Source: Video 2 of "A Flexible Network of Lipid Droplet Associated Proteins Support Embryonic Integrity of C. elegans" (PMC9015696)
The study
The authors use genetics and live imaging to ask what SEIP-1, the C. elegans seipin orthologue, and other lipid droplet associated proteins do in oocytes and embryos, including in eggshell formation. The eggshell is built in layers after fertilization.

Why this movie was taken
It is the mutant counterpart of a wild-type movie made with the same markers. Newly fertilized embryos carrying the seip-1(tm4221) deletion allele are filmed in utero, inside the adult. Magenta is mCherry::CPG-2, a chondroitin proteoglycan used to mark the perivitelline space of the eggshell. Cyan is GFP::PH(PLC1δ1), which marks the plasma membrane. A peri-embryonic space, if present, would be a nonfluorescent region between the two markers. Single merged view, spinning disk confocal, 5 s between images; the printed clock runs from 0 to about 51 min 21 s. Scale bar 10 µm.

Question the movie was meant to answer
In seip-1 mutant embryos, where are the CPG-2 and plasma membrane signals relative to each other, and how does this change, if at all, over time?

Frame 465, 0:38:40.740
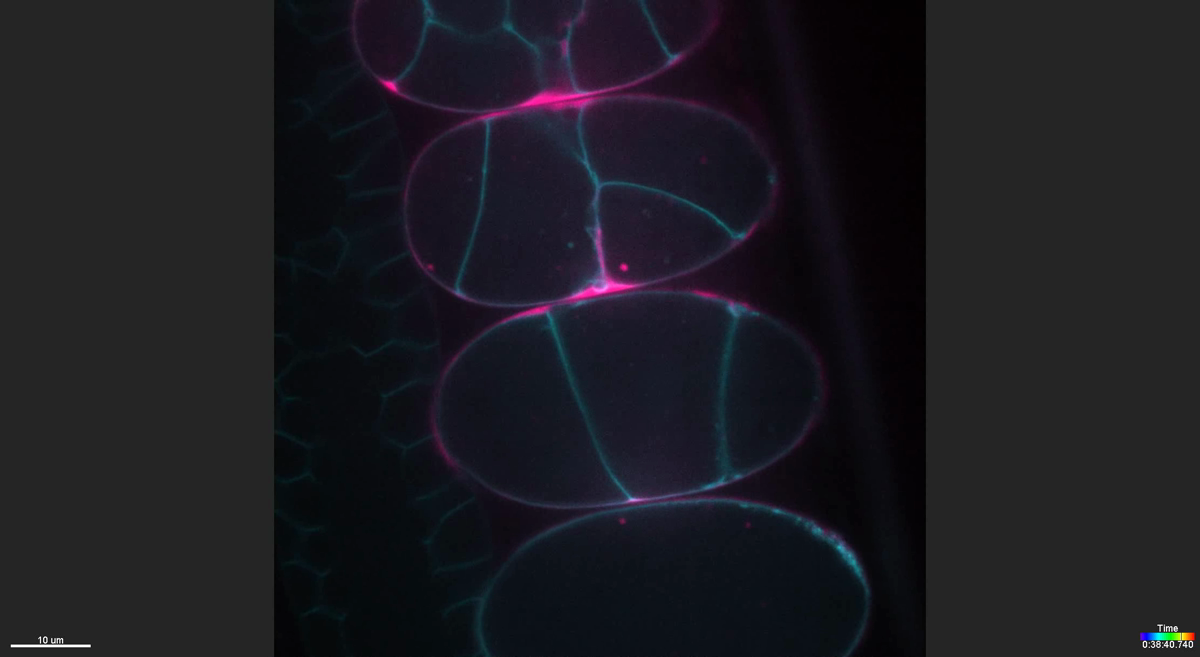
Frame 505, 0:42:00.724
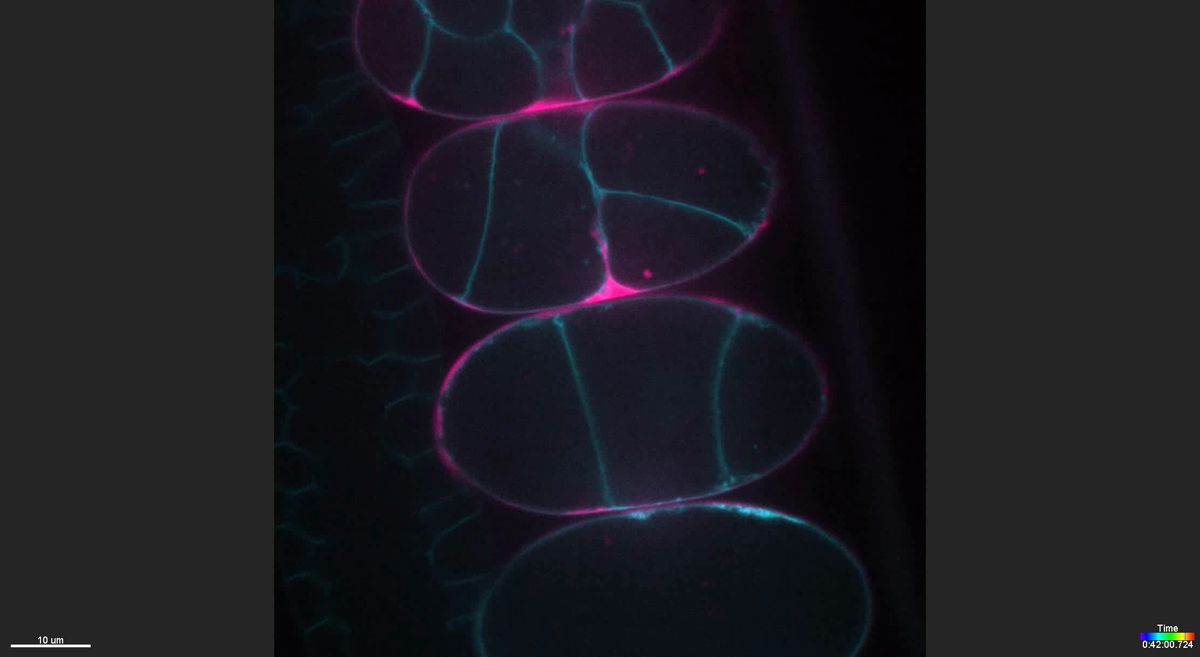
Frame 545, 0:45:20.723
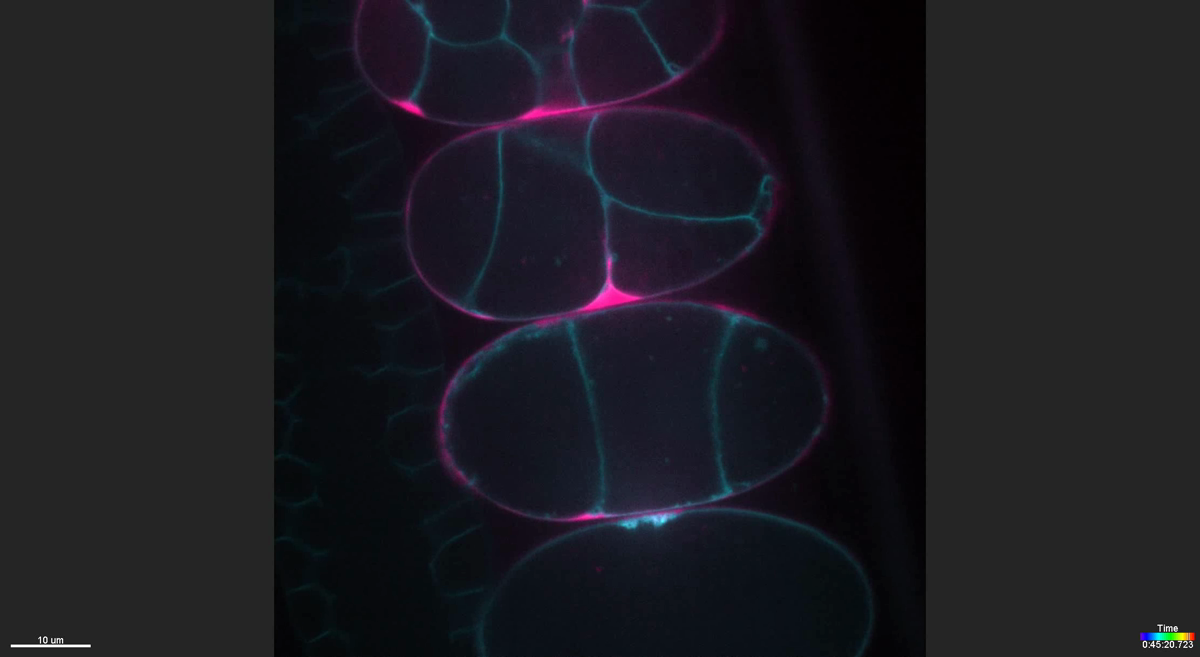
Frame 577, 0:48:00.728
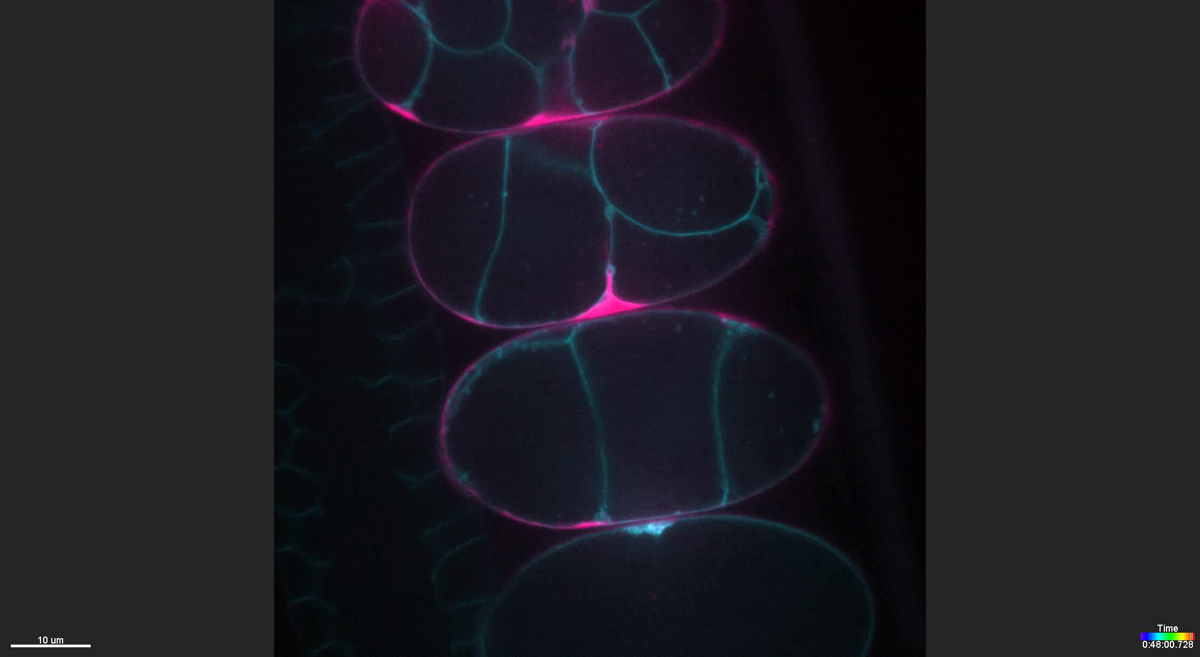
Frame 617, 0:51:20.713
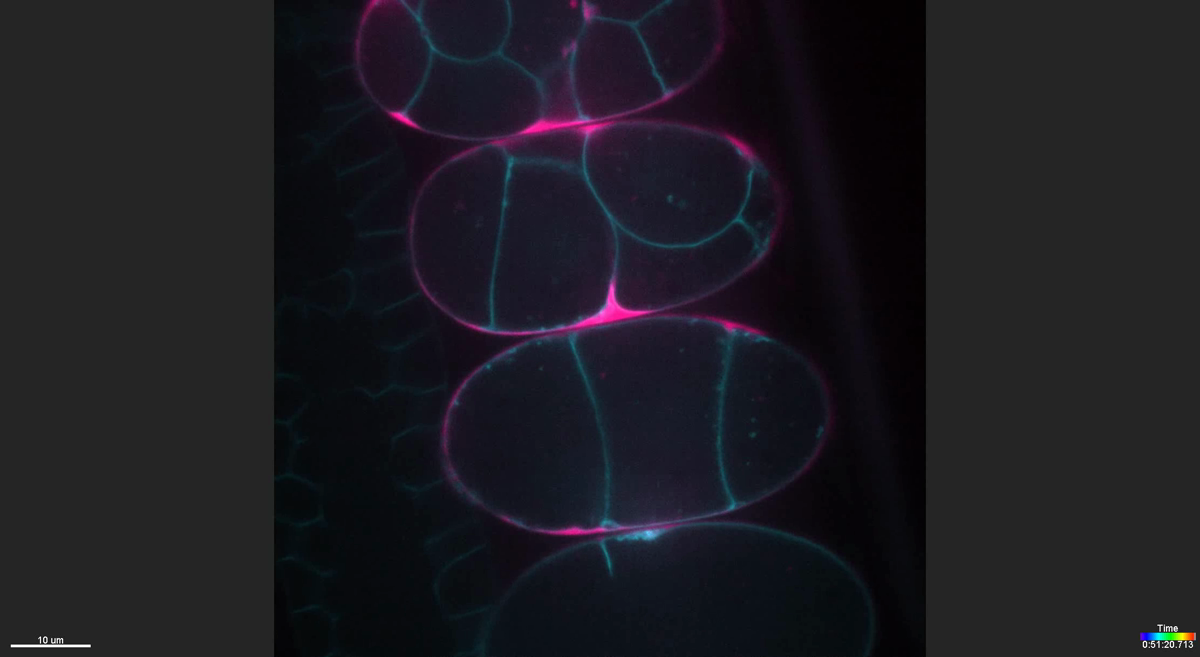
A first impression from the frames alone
CPG-2 enters a blastomere contact and is then reshaped into a wedge and spike. Seen: the base of this contact opens from about 36 min. CPG-2 fills it, extends roughly 7 µm up between the cells, then narrows to a spike above a broad base, with cell membrane on its sides. Established: a perivitelline proteoglycan should be kept away from blastomeres by the permeability barrier. Inference: without the barrier, CPG-2 behaves as a mobile extracellular filler that cell contacts can admit and squeeze out. This goes beyond a missing gap, because eggshell matrix could interfere with blastomere adhesion or contact signalling.

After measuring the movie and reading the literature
Eggshell matrix trapped between two mutant cells
At one cell contact in one worm embryo lacking seipin, an eggshell proteoglycan was carried inward at the tip of a dividing cell's furrow, remained there as a bead for about 20 minutes, joined a wedge that opened at the embryo's edge, and then receded.

This rests on one contact in one embryo, in one focal plane. Depth, adhesion and CPG-2 mobility could not be tested.

The eggshell of a worm embryo normally keeps the proteoglycan CPG-2 outside a lipid barrier, with a dark gap between it and the cells. In this seip-1 movie CPG-2 lies directly against them. The first reader saw it enter a contact between two cells late in the movie and change from wedge to spike.

The wedge is real. It grows from about 0.5 µm² at 34 min to 11 µm² at 39 min and 14-15 µm² at 46-50 min. A column above it reaches 8-8.6 µm at 38-41 min and shrinks to 3.8 µm by 51 min. The display is clipped, so shapes can be trusted but amounts cannot.

The order differs from the first report. An earlier wedge formed at the same place by 14-18 min. At frames 213-229 a bolus separated from it and moved inward at the furrow tip, with the contact closed behind it. I followed that bead through 124 of 124 kept frames, from 19 to 39.5 min, with no step above 0.5 µm. More beads appeared by 33-37 min with the base closed; deep and outer CPG-2 joined at about 38 min. The column then receded. Thus CPG-2 was already inside, although fresh entry probably added to it.

The effect is not general. Clear inward trapping occurred in 1 of 3 mutant furrows visible in plane; the middle embryo's first cleavage showed none. Wild type showed it in 0 of 2 furrows. Magenta excess was 105 units in this contact, 4-9.5 in other mutant contacts and 5-8.5 in wild type. Missing barrier may permit trapping, but evidently does not ensure it.

The simplest account is that, without the gap, CPG-2 fills space outside the cells and furrows and contacts shape it. That the beads are extracellular, and that the same material recedes, are inferences. The main rival for the late opening is a neighbouring groove rolling into focus: oblique membranes and haze are present, and sharpness falls gradually, though without a jump at the opening. No effect on adhesion or signalling was tested.

The source paper reports the missing gap and pictures CPG-2 wedges at two-cell contacts in Figure 1F; Figure 4A,B shows the gap restored. I found no account there of trapping or its time course. Olson et al. 2012 and Bai et al. 2020 could not be opened. What remains new is a single filmed case within a known phenotype.

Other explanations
1. Optical section or embryo rolling as the main cause of the 36-40 min opening (about 0.25). For: single plane; oblique out-of-focus membranes and magenta haze at frames 397-459 sharpen into the wedge; sharpness falls gradually later. Against: no sharpness jump at opening, and the earlier pinch-off and bead are followed frame by frame. It does not explain the earlier trapping easily.
2. Fresh entry from the opened base as the only route (about 0.1). For: the wedge grows greatly after 37 min, so some new entry is likely. Against as sole route: CPG-2 was inside with the base closed.
3. Endocytosed CPG-2 near the membrane (about 0.15 for some beads). For: magenta spheres lie within the lower outer cell next to the contact (frames 295-529). Against: the tracked bead stays on the contact line and derives from the outer wedge.
4. Saturation, bleed-through or bleaching (below 0.05). For: clipping enlarges the wedge. Against: contacts with similar cyan show almost no magenta.
5. A normal feature of wild-type cleavage (about 0.1). For: few wild-type furrows and stages, different display scaling, and most mutant furrows also lack it. Against: 0 of 2 wild-type furrows; contact magenta/cyan 0.10-0.16 against 2.07.

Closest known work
Nearest paper opened: PMC9015696 (the source). Same: CPG-2 wedges directly against blastomeres in seip-1 mutants, Figure 1F. Left as new: one filmed case of CPG-2 carried inward by a furrow, held as a bead, rejoined to the periphery and receding.
PMC5603424, WormBook review (passages read): CPG-2 marks the matrix outside the permeability barrier, thought to be fluid-filled. No CPG-2 within blastomere contacts in the passages read.
PMC11051982 (passages read): seip-1(A185P) eggshells admit DAPI. Nothing on CPG-2 in contacts in the passages read.
PMC10656516 (search opening only): pressurised fluid opens microlumens at cell contacts; an analogy in another system.
Not opened: Olson et al. 2012, which the source cites for similar CPG-2 next to the membrane after perm-1 or dgtr-1 loss (the PMC id I recalled was unavailable; not found by search), and Bai et al. 2020 (not found). Either could contain this.

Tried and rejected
Entry only from the opened base: rejected by the kymograph, enlarged frames and bead track. Bleed-through: rejected by neighbouring contacts. Repeated frames or abrupt refocusing: not found. A claim that trapping is general in seip-1 furrows: dropped, because only 1 of 3 showed it clearly. Automatic base detection disagreed with hand anchors by up to 15 px and was not used. Three stray contact traces excluded. The Video 1 scale bar was not calibrated reliably, so no wild-type micrometre values are given. The wide middle-embryo crops in a check cut off part of the shell side, so that embryo's second cleavage is judged also from checks and remains ambiguous.

